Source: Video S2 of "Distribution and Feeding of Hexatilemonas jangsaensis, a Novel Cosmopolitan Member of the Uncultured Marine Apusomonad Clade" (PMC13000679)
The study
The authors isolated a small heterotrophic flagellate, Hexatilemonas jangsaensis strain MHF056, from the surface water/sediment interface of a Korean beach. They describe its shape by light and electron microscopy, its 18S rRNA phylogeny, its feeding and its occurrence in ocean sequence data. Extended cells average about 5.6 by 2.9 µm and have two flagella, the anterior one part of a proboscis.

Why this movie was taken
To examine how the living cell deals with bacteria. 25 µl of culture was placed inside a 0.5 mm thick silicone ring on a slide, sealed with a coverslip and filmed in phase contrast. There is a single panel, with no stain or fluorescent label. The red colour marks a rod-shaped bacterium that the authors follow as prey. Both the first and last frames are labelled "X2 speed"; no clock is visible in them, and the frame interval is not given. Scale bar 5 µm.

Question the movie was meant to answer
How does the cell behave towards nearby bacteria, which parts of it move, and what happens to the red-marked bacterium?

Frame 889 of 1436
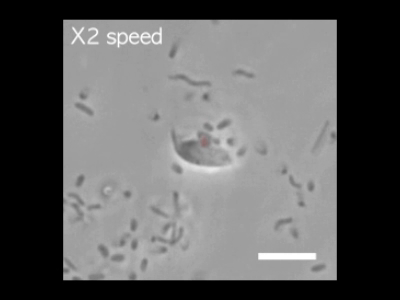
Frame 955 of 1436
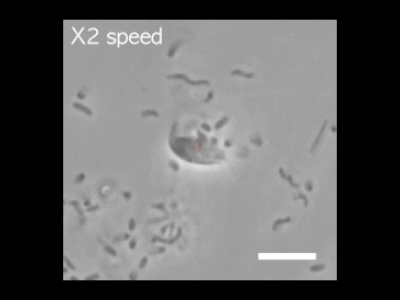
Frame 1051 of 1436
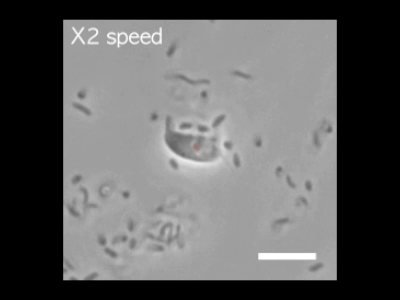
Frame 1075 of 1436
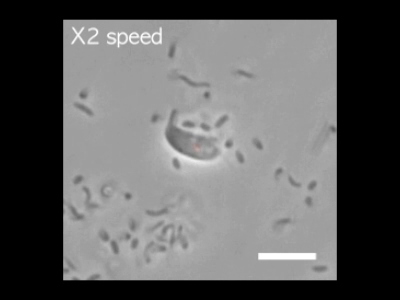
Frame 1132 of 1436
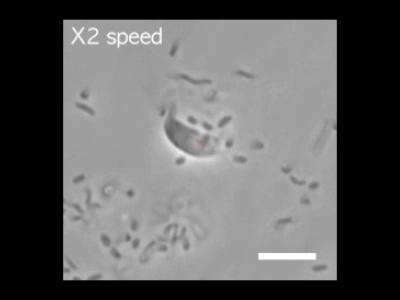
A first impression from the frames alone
Inward movement of the prey coincides with a lasting change in posterior shape and the appearance of the posterior thread. In the frames, the posterior end is a sharp, dense taper up to about 902. From 943-1025 it becomes pale, blunt and ill-defined and never fully regains the taper. A fine thread becomes visible behind it, and the mark moves inward in the same window. The notes treat these separately. Inference: either ingestion reorganises the rear cytoplasm and exposes the trailing flagellum, or the cell rolls or lifts its rear at this time. In the second case part of the apparent entry would be a change of viewing angle. This is the most important alternative to ingestion.

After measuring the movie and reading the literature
Rear shortens before prey enters; no roll seen
In one filmed cell, the pointed rear pulled back shortly before a captured bacterium moved inside, the tail thread had been there all along, and there was no sign in this single focal plane that the cell rolled.

This rests on one cell and one uptake. The decisive tests, focal stacks and more feeding cells, cannot be run here.

The first reader saw three changes together: the captured bacterium moves inward, the rear turns pale and blunt, and a thread appears. The concern was that the cell had rolled, making a bacterium lying on it seem swallowed.

The third change is not an event. Averaged frames show the thread from near the start, lost at 451-630 when focus and body position change, and back by 721, before uptake. It becomes easier to see when the rear withdraws.

The first two are real but not simultaneous. The mark moves about 0.7 µm deeper, with its midpoint at frame 935. The tip shortens first: 5 of 7 ways of defining it put the midpoint at 885-901, while 2 show only a gradual decline. Strong paling comes after entry and is mostly halo filling the space left by the tip. The rear had also retracted four times before and recovered with the prey still outside, though two of those overlap defocus. So 1 of 5 retractions accompanied uptake; it was also the only lasting one. A causal link is untested.

Rolling is unlikely. A dark granule on the opposite edge stays within about 3 px from 899 to 1007 while the mark crosses 6-8 px. The same granule moved 11-16 px in earlier posture changes, so the measure responds to sliding and bending, though no known roll was available as a control. Edge slope and background focus are steady. The pocket stretches inward and a pale-rimmed body later lies within the closed outline. After 1007 the cell slides, so later mark movement is less certain. The mark itself is a hand-placed overlay.

The source paper reports the pocket, inward transport, plastic body and elusive posterior flagellum. Figure 3A shows this cell with a blunter last panel, without comment. The paper says only the proboscis moves while feeding; here the body also shuttles until about frame 880, then quietens. That quiet spell could be chance (p about 0.09). Video S1 has no uptake and cannot test it.

Ingestion stands for this one event; the thread's appearance is a visibility effect; the rear change is most simply an ordinary posture change. A preparatory contraction is possible but has little support.

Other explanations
1. Roll, tilt or rear lift mimics entry (about 10%). For: slope ranges 0-30° elsewhere; posture shifts after 1007; no z-data, no roll control. Against: granule, slope and background focus steady while most of the entry occurs; pale-rimmed body within the outline.

2. Ingestion reorganises the rear and exposes the flagellum (about 8%). For: lasting change; strongest paling follows entry. Against: tip leads by 34-50 frames (5 of 7 definitions); thread seen hundreds of frames before; material near the tip does not pale.

3. Focus or halo only (about 7%). For: explains thread loss at 451-630 and part of two earlier episodes; tip midpoint depends on definition, with no fit in 2 of 7. Against: every tip definition is shorter after 900 than at 810-840, with steady focus at 900-1000.

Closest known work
PMC13000679 (source, opened): nearest. Same uptake, plastic body, hard-to-see posterior flagellum. Left as new: in this one cell, rear shortening precedes entry and the body moves repeatedly before it.

PMC4012994 (passages read; Salpingoeca rosetta): bacterium engulfed over about 20 s, then carried inside, but at a collar; rear contraction not described in those passages.

PMC12273632 (passages read; phagocytosis review): membrane extension and contraction, and a debated myosin II role in closing the cup; these act at the uptake site, not at the opposite end of the body.

Torruella 2023 (Catacumbia) and Heiss 2015, 2016 are cited by the source but were not found in my searches, so a prior description cannot be excluded.

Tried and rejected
Whole-cell segmentation failed twice; a third lost the pale rear, so only its front position is used. The first thread filter responded to cell edges and bacteria, with controls as high; replaced in a check. The first drift script failed, rerun in a check. The lead of 48 frames (bootstrap 38-60) came from one tip definition and that interval was too narrow; replaced by 34-50 across definitions. Granule positions after about 1040, and some early low-contrast ones, jump to other spots and are not used. Part of a check crashed; rerun in a check. No absolute time is claimed, since Figure 3 panels were matched to frames only by eye.

